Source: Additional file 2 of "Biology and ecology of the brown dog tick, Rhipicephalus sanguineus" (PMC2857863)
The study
The author reviews how this three-host tick lives on and off dogs, including attachment, feeding, mating, egg laying and moulting, with some unpublished observations and films of his own.

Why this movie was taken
It illustrates the moulting section. Several nymphs lie close together, filmed in ordinary colour light with no stain or fluorescent marker and no experimental treatment stated. The old skin left behind at a moult is called the exuvia. According to the paper, white spherules seen at moulting are faeces, made of guanine, xanthine and similar compounds. The white fibrous material at the left is not identified. It is unclear whether the animals are moulting into or out of the nymphal stage. Single view, 768 by 576 pixels; no clock or scale bar, and the frame interval, playback speed and temperature are not stated.

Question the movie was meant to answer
What do the ticks in a group do during moulting?

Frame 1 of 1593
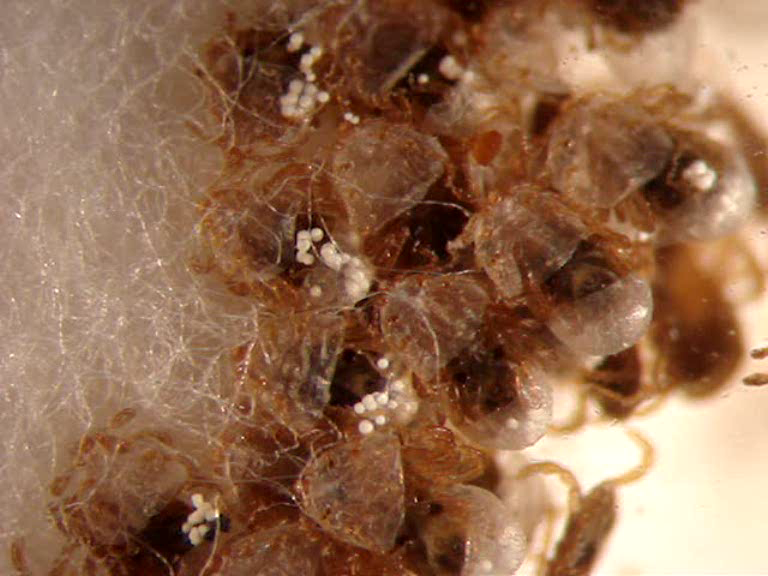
These are brown dog ticks gathered in a tight group off the host, apparently caught at different points of one moult. After a blood meal, a hard tick digests while its epidermis separates from the old cuticle and secretes a new, larger one beneath. The old skin then splits and the tick works its way out, in arthropods generally by raising body fluid pressure and moving its body and legs. Ticks excrete nitrogen mainly as guanine, which is poorly soluble and costs little water to void, and it builds up in the Malpighian tubules and rectal sac during the moult.

The skins have split crosswise along a clean edge, with a translucent front half toward the fibres and a clear, rounded rear half behind. Some may be empty, but in at least two near the open side a tick still fills the gap: ring-like and radial markings, probably the anus and its surrounding grooves, show on dark tissue that runs under the rear half. These look like ticks partway out, belly toward us. White spherules, the faeces described in the paper, lie at several openings and on or inside rear halves. In the author's companion film a spherule appears at the split while a female is still in her nymphal skin, so voiding can precede emergence.

At the group's edge, dark, flat-bodied ticks with extended legs look already free, though their stage cannot be settled here. The movie can show whether neighbours emerge together, and whether freed ticks stay or leave.

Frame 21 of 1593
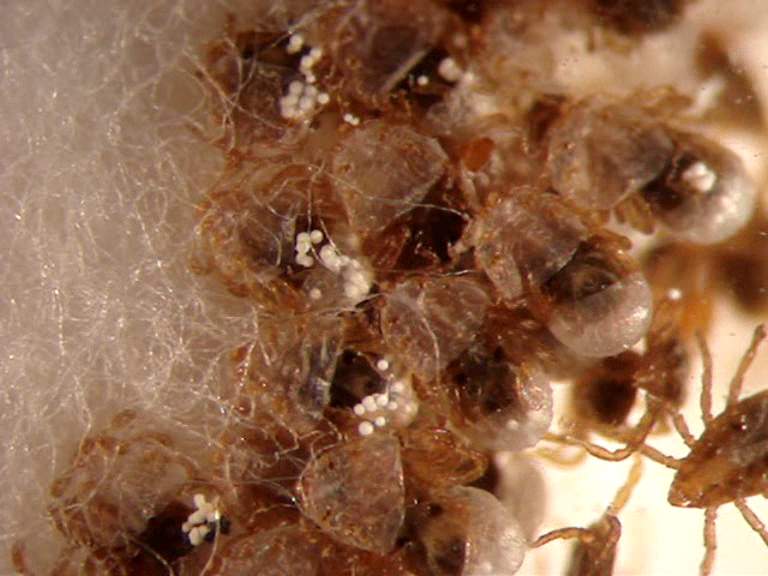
The movement comes from already free ticks at the edge of the group, while the skins and partly enclosed bodies hold still. One flat, unfed-looking tick walks in from the open side, legs first and then body, until its outstretched legs reach the edge of the cluster. The tick below it folds and lowers its forelegs, and a larger body behind shifts away, so neighbours may be jostling or responding to contact. Tick forelegs carry Haller's organ, which senses odour and humidity, so reaching may be sampling as well as walking. In other ticks, guanine and xanthine in excreta act as assembly signals; the faeces here might hold ticks together similarly, but one approach cannot show attraction.

A single white spherule changes position among the moving bodies behind, probably carried on one of them; voiding is not seen. The clear, rounded walls do not pulse or swell, so some may be empty parts of exuviae rather than inflated ticks, though the interval may be too short to tell.

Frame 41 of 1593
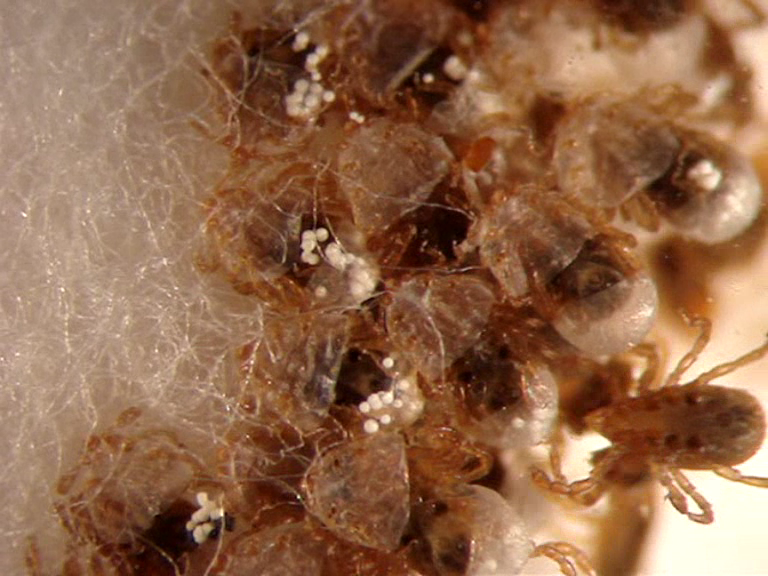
Freed ticks keep pressing into the group rather than dispersing, at least over this interval. The flat tick walks on until its narrow front end sits against the outer bodies and its rounded rear is in view, its legs stepping in turn while its forelegs reach into the gap between them. A second tick comes up from below, sweeping its forelegs quickly, and ends with its front partly under the first one. Neither visibly recoils, which fits the tolerance of contact seen in tick aggregations elsewhere, though shelter-seeking or simple crowding would look the same.

The walker's slim body suggests that its blood meal has been used up in digestion and tissue building; the paired dark patches are probably gut branches or leg bases seen through thin cuticle. A ring near its rear, probably the anus, shows that it is belly toward us.

The split skins and attached faecal clusters do not change. Beneath the clear wall nearest the open side, a similar ring lies on dark tissue, so that skin probably still holds a tick and its moult has paused or is too slow to register here. The lone spherule disappears among moving legs, so it was probably hidden or carried off.

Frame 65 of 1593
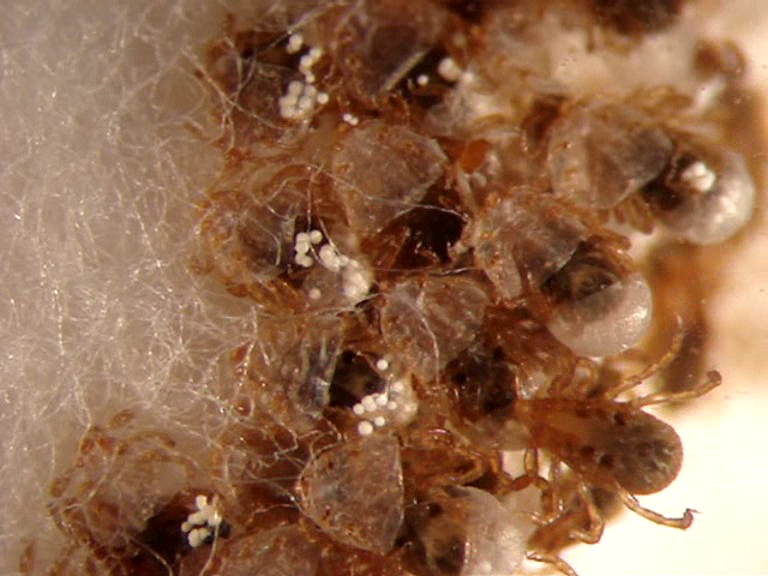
The walking tick has changed from travelling to wedging itself into the group. It advances quickly at first, pivoting so that its rear swings outward, then slows once its front meets the outer skins. From there its hind feet stay planted while its body creeps forward and the front legs fold and shift among the skins. That is how a tick braces and pushes or pulls into a narrow space. In ticks generally, paired claws and an adhesive pad give each foot its grip, leg muscles flex the joints, and body-fluid pressure helps extend them. The final slowing could be a physical stop or settling on contact.

The second tick stays largely hidden beneath the first, and neither withdraws. Another body, deeper and out of focus, shifts along the outside of the group, so more than one freed tick is active here.

No animal visibly emerges. The clear-walled skins and their faecal clusters hold still, apart from the wall at the walker's front, which it partly covers and may be pressing.

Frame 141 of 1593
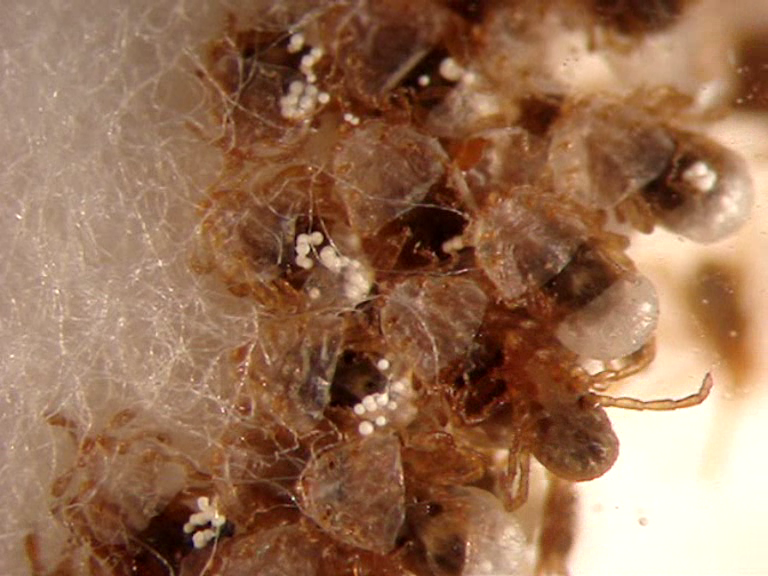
The walking tick works deeper into the group by releasing some legs while others stay extended. Its front disappears among the skins and its rear swings inward. The hind leg on the open side folds beneath the body, then one of the two outstretched far-side legs tucks under the neighbouring clear wall. The last stays stretched out with its foot nearly in place, perhaps as a brace, though it could simply be trailing.

Late in the push, that clear wall tilts outward, and its rim begins to uncover more of the dark, ringed rear beneath it. The wall is therefore the loose rear half of a skin that a tick is still leaving. The enclosed body itself hardly moves, so the walker's pressure is the likelier cause here than a push from inside, though coincidence in time does not prove it. Its faecal-bearing neighbours barely move, and no tick comes free.

A different flat tick comes in from the open side, reaches toward the walker's hind legs, then withdraws out of view. That qualifies the earlier impression that freed ticks only press inward: nearness to the group does not always lead to joining it. Whether contact turned it away, or it was merely exploring, cannot be told.

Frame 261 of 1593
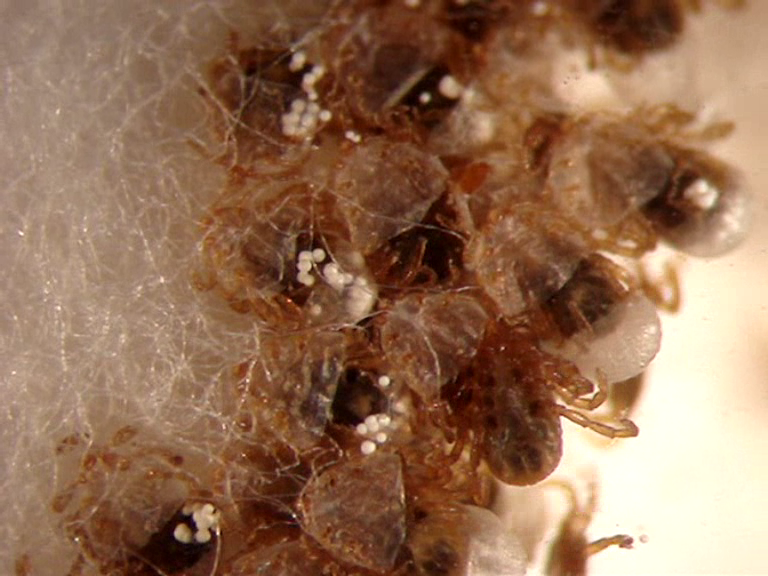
The walking tick stops advancing and settles against the group, while the clear wall beside it slips a little farther back over a tick still leaving its skin. The walker first pivots inward, swinging its rear toward the skins and drawing its long outstretched leg back and down. After that its body barely shifts, and only its open-side legs fold, cross and partly re-extend, probably a change from locomotion to gripping.

The wall's rim moves outward early, about when the walker pivots, then nearly stops. More of the enclosed rear is bare: a ring with pale grooves radiating from it, the belly end of a tick. A thin leg then shows along its flank, either the moulting tick's own or a neighbour's. The wall does not return to its old place, so this is a step of shedding rather than a tilt.

Behind the wall, another tick works along the edge, its body and hooked legs showing intermittently. A tick below repeatedly reaches with its legs, comes close to the walker's rear, then draws away, and a blurred tick farther out leaves view. Together they support mixed joining, exploring and leaving, rather than steady assembly.

Deep among the skins, pale spherules vanish from a dark gap and legs become visible there, so a hidden tick probably moved them. Most faecal clusters stay in place.

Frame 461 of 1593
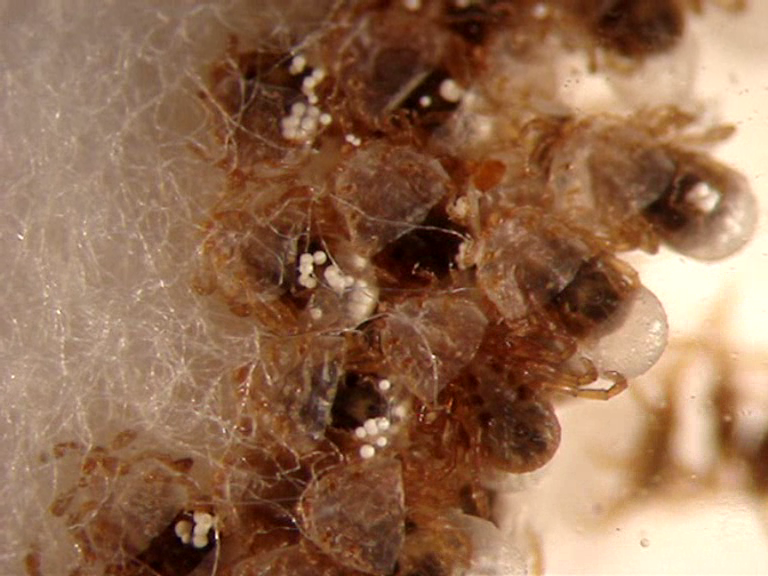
The group shows unequal site fidelity: the wedged tick holds its place while a neighbour walks off. The tick behind the clear wall anchors and stretches its legs on either side of it, then slides out below and crosses the walker's hind legs into open space. Contact does not make it stay, nor does it dislodge the walker, whose body shifts slightly inward as its open-side leg folds beneath the wall, probably to renew its grip. Other ticks then move through the open area, too far out of focus to tell whether the departing one is among them.

Deep in the group, the legs withdraw from the dark gap and pale spherules reappear at its margin. This strengthens the idea that a hidden tick shifts these deposits, or the skins carrying them, rather than newly voiding them.

The clear wall slips only slightly outward and keeps its shape, as light cuticle would, while the ringed rear inside stays nearly fixed to the front half of the skin. That tick's moult therefore continues slowly at most, and it shows no visible pulsing that would drive the skin off. Other ticks may help to dislodge it as they push past.

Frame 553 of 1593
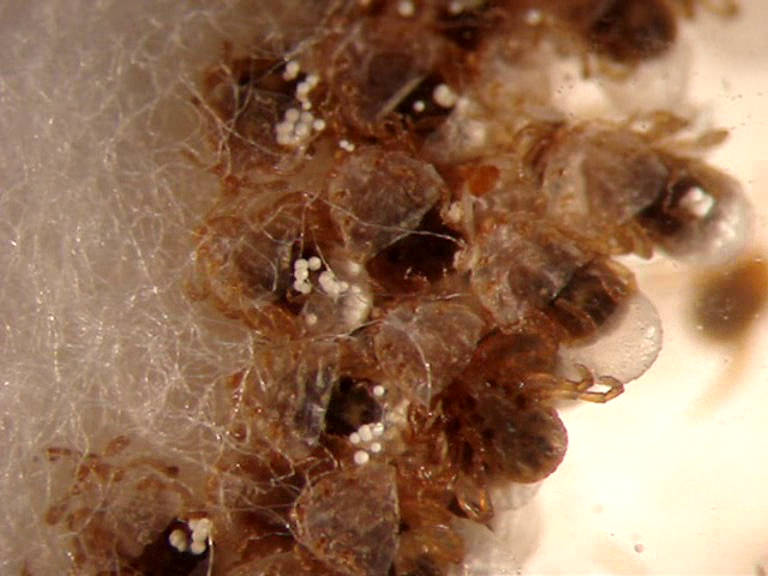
The wedged tick keeps its hold but changes posture, while a free tick passes without joining. The wedged tick's rear swings outward early, exposing more of its body, and then nearly stops. A leg on its open side stretches out past the rear, then folds back under it. This is probably a search for a foothold or a change of grip rather than a retreat, because the body does not leave the gap.

Two hooked legs stay braced at the clear wall, and a smooth reddish-brown surface comes into view behind them. Another tick is probably sharing this crevice, though overlap hides which legs belong to whom.

On the moulting tick under the clear wall, a folded, reddish-brown leg becomes plain along the exposed flank. It lies tightly bent against the body and hardly moves afterward, as a leg newly uncovered by the old skin would, so it is probably the moulting tick's own. The wall itself holds nearly still, and the tick's front remains under the other half of the skin.

Outside, a blurred tick walks steadily along the group and beyond the clear wall; another leaves view. The passing tick may be at a different depth and may never touch the group, so its failure to join says little about attraction.

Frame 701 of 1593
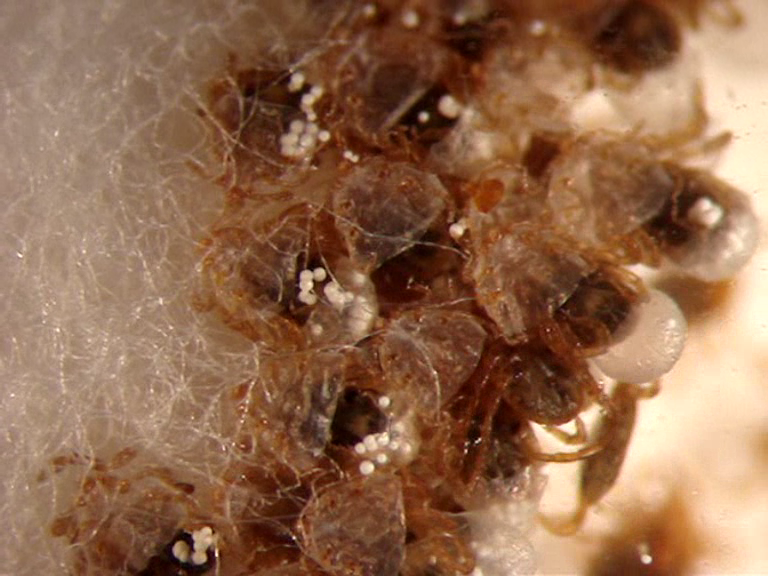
The moult under the clear wall takes a larger step, and a second tick still inside its skin comes into view. As the neighbours beside it shift, the wall swings outward by about one eighth of a free tick's length. It leaves more of the grooved rear bare, with folded legs lying along its flank. The body inside barely follows, so the rear half is slipping off the tick rather than the tick pushing out with it. Pressure from neighbours may help.

Meanwhile a free tick enters the open space with its forelegs stretched ahead, then hooks them among the legs at the wedged tick's rear. Extended forelegs probably let Haller's organs sample the air and nearby surfaces before the claws take hold. The newcomer then turns side-on beneath the clear wall, exposing a body thin as a leaf, which supports an unfed, post-moult state and explains how these ticks fit between skins.

Late on, the wedged tick swings its mottled rear and curled legs upward beneath the moulting tick. This uncovers the lower split skin it had been lying over: a dark body with its own clear rear wall and a faecal spherule on that wall. That body was there at frame 1, so it is probably a second tick partway through its moult.

Deeper in, reddish-brown cuticle fills part of the dark gap, again suggesting a hidden tick.

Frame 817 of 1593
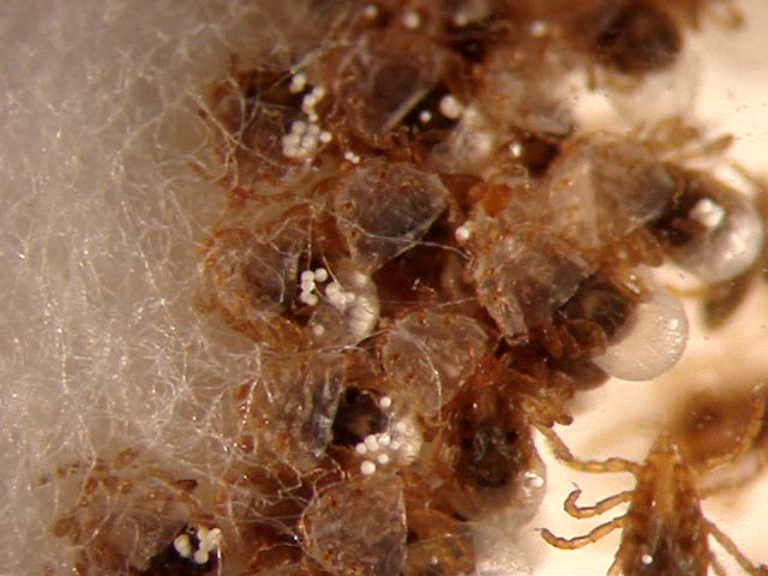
The second moulting tick, now uncovered, begins to back out of its split skin. Once the wedged tick has slid inward beneath the upper one, the dark body in the lower skin shifts slowly rearward from under the front half. It pushes its clear rear wall and the spherule on it along as it goes. Two and then three folded feet project beside its flank and stay there, probably its own legs coming free of the old cuticle. The movement is small, less than a tenth of a tick's length, and no steady pulsing of the body shows.

The first moulting tick scarcely changes. Its grooved rear and folded legs stay exposed, and the clear wall keeps the position it reached earlier.

Around them, free ticks go on moving. The leaf-thin one does not stay: it passes behind the upper clear wall, and a similarly slim body then appears on the far side, heading for the next skin, so its earlier contact was probably a stop along a route. Late on, a newcomer walks in forelegs first, one reaching the folded feet of the lower tick, where it may be sampling by touch and odour through Haller's organ. The touched feet barely shift.

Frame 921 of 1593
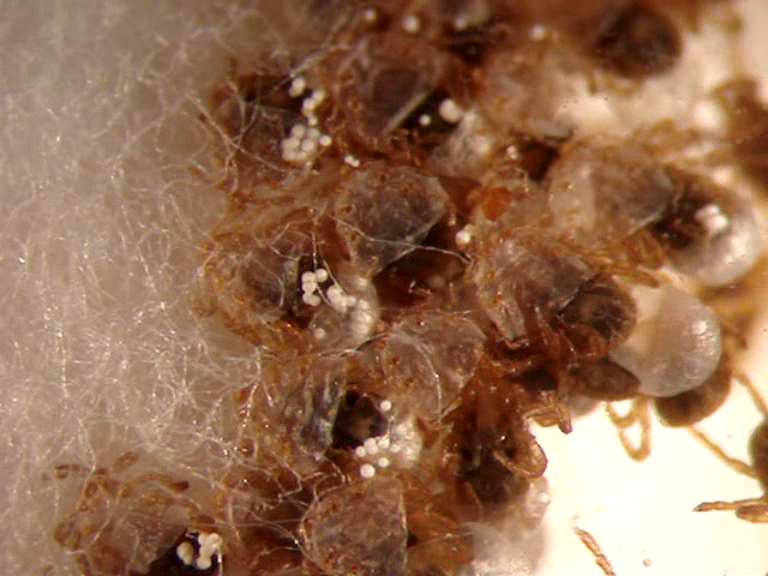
The upper moulting tick loses most of the rear half of its skin as a newcomer climbs across it. The newcomer goes past the feet it reached, hooks a foreleg over the clear wall's outer edge and tucks its narrow front behind. As its body enters, the wall is carried outward by about one sixth of a free tick's length. A gap opens between the wall and the moulting tick, whose rounded, radially grooved rear now stands almost bare. One leg also sticks out straight on its far flank. The uncovered body does not pulse or move back in this step, so the passing tick probably pulled or pushed the loose cuticle away, whatever loosened it first.

The lower tick keeps backing out. Its paired dark patches shift rearward, and a hind leg springs free beside its body, straightens, then bends into a loop. Both its leg bases and rear are now clearer, and its rear presses into its own clear wall. This is emergence in progress, rear first, with the mouthparts still forward under the skins.

Behind the newcomer a second tick closes in, overlapping its legs, and others pass. Free ticks thus keep moving over neighbours that have not finished moulting.

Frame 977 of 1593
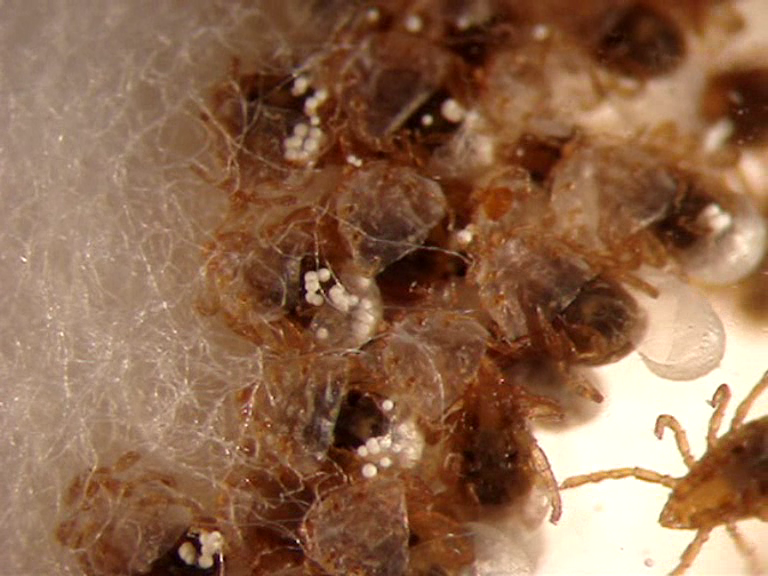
The newcomer's squeeze behind the clear wall proves to be a passage, and it leaves the upper tick's rear free of its old skin. The newcomer's body and folded legs come out along the far side, then move away. The wall it passed is see-through and creased but still rounded, which confirms that it is empty cuticle; it now lies behind the moulting tick rather than around it. That tick's rounded rear shows radial grooves and a scalloped edge, probably festoons, while its front stays under the other half of the skin. A slim dark body beneath it, probably the tick that slid in there, also draws inward, uncovering another pale, rounded wall.

The lower tick has its leg bases, rear and narrow front in view. Its freed hind leg straightens outward early, then holds, while its other legs remain folded against its sides and its body hardly shifts. It seems to pause between freeing the hind legs and freeing the rest, perhaps while new cuticle firms, though this cannot be seen.

Another tick walks in, slowly showing its legs and then its narrow front. One foreleg reaches the lower tick's extended leg by the end, perhaps probing by touch and odour. Four legs show along one side, so this tick is past the six-legged larval stage, though nymph or adult remains open.

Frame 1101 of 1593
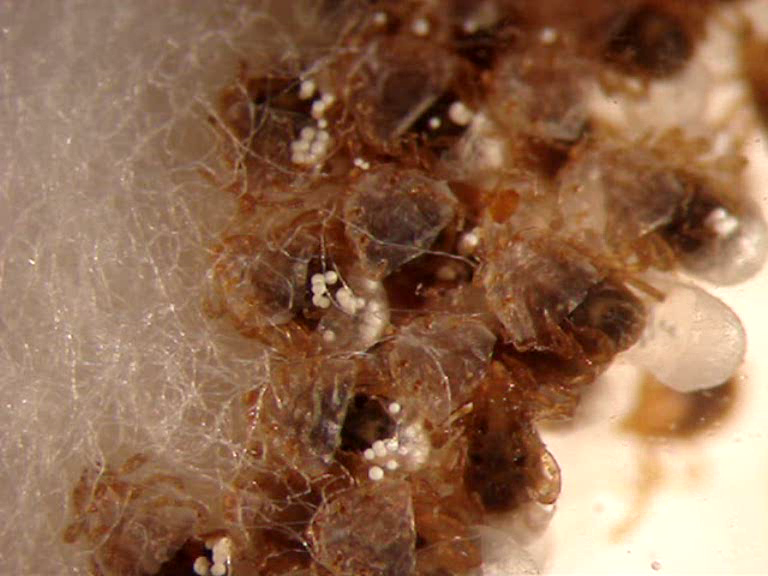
The contact ends in separation: the visiting tick backs or turns away quickly and is soon out of view, while the tick it touched gradually folds its extended leg against its flank. This may be a mild response to touch or just a change of posture, but it again shows that contact need not recruit a visitor.

The touched tick is the lower moulting one, and its moult is nearly at rest. Its tapered front shows among the skins, its rear sits in its clear wall, and the legs ahead of the freed hind leg remain bent close to the body. It barely moves backward in this interval.

The upper moulting tick's rear stays bare and still, with no visible pulsing. A foot that hung below it swings up and folds along its lower edge; this is probably one of its own freed legs, although a hidden neighbour cannot be excluded. Reddish-brown cuticle also fills the space there, as if another tick is packing itself in beneath. The shed wall behind it swings farther outward and keeps its shape, with dark specks appearing inside.

Late on, a blurred tick comes out from behind that wall, legs trailing into the open; it may be pushing the wall or passing at another depth. A pale spherule reappears in the dark gap.

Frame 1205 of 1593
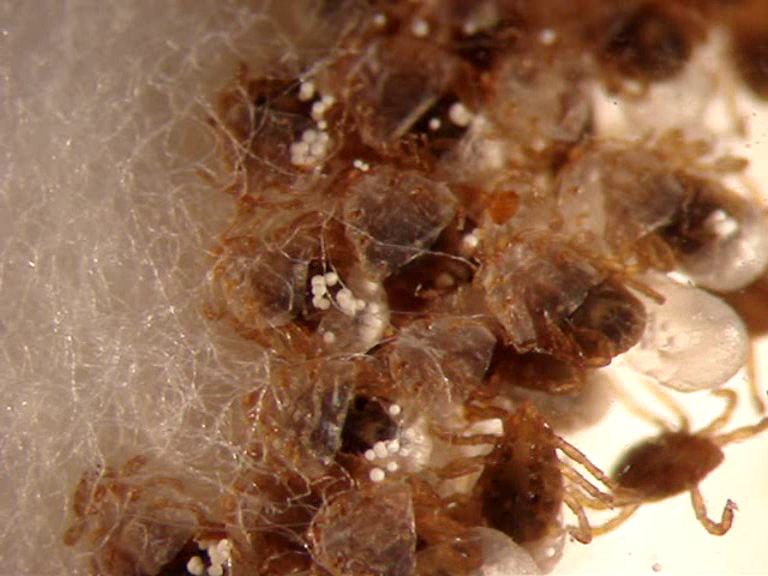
The lower tick completes the main part of its emergence. Its freed hind leg straightens first; then the body slides backward, slowly and then in one quick burst, by about one sixth of a tick's length. The narrow front with the mouthparts comes clear of the skins, and the legs that had stayed folded on both sides swing out straight within the same short burst. Counting from frame 1, its body has backed out by roughly half its length. This is the rear-first exit of a moulting tick: the front half of the skin stays behind and the rear rests in the old clear wall. Leg extension, helped in ticks by body-fluid pressure, may supply part of the push.

Another tick, the one that came from behind the upper clear wall, approaches just as this happens. It walks in beside the lower tick's legs, reaches up, hooks forelegs near the wall's rim, then rolls nearly edge-on and swings outward. Its arrival may have prompted the final movement, but the order alone cannot show that.

The upper moulting tick does not follow. Its rear stays bare and motionless, its front still covered, so neighbours are not finishing in step. Most faecal clusters stay put.

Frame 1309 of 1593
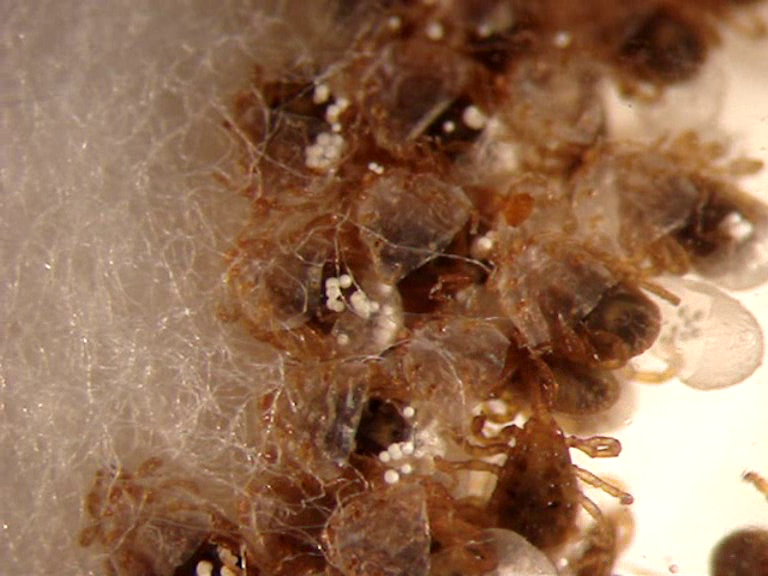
The newly emerged lower tick begins to use its legs. Its forelegs curl, then one extends up among the neighbouring skins while its body moves little and its rear stays against its old clear wall. So soon after leaving the skin its cuticle is probably still hardening, and it stays where it moulted rather than walking off.

Soon afterward, the tick packed beneath the upper skins slides partly back out, rear first, exposing a rounded, ridged margin in front of an empty-looking pale wall. Foreleg contact may have prompted this, but crowding or independent backing would look the same. Because the body was hidden before, its exposure is not evidence of emergence from an old skin.

The edge-on visitor swings around under the shed clear wall, touches its rim, then drops along the emerged tick's flank and is largely hidden by the end. A third tick approaches and moves off.

As that wall tilts, a cluster of dark specks shows more plainly on or inside it. They could be faecal spherules, opaque against the backlight, left in the cast rear half of the upper tick's skin. The upper tick itself stays partly enclosed, its rear bare and its front covered.

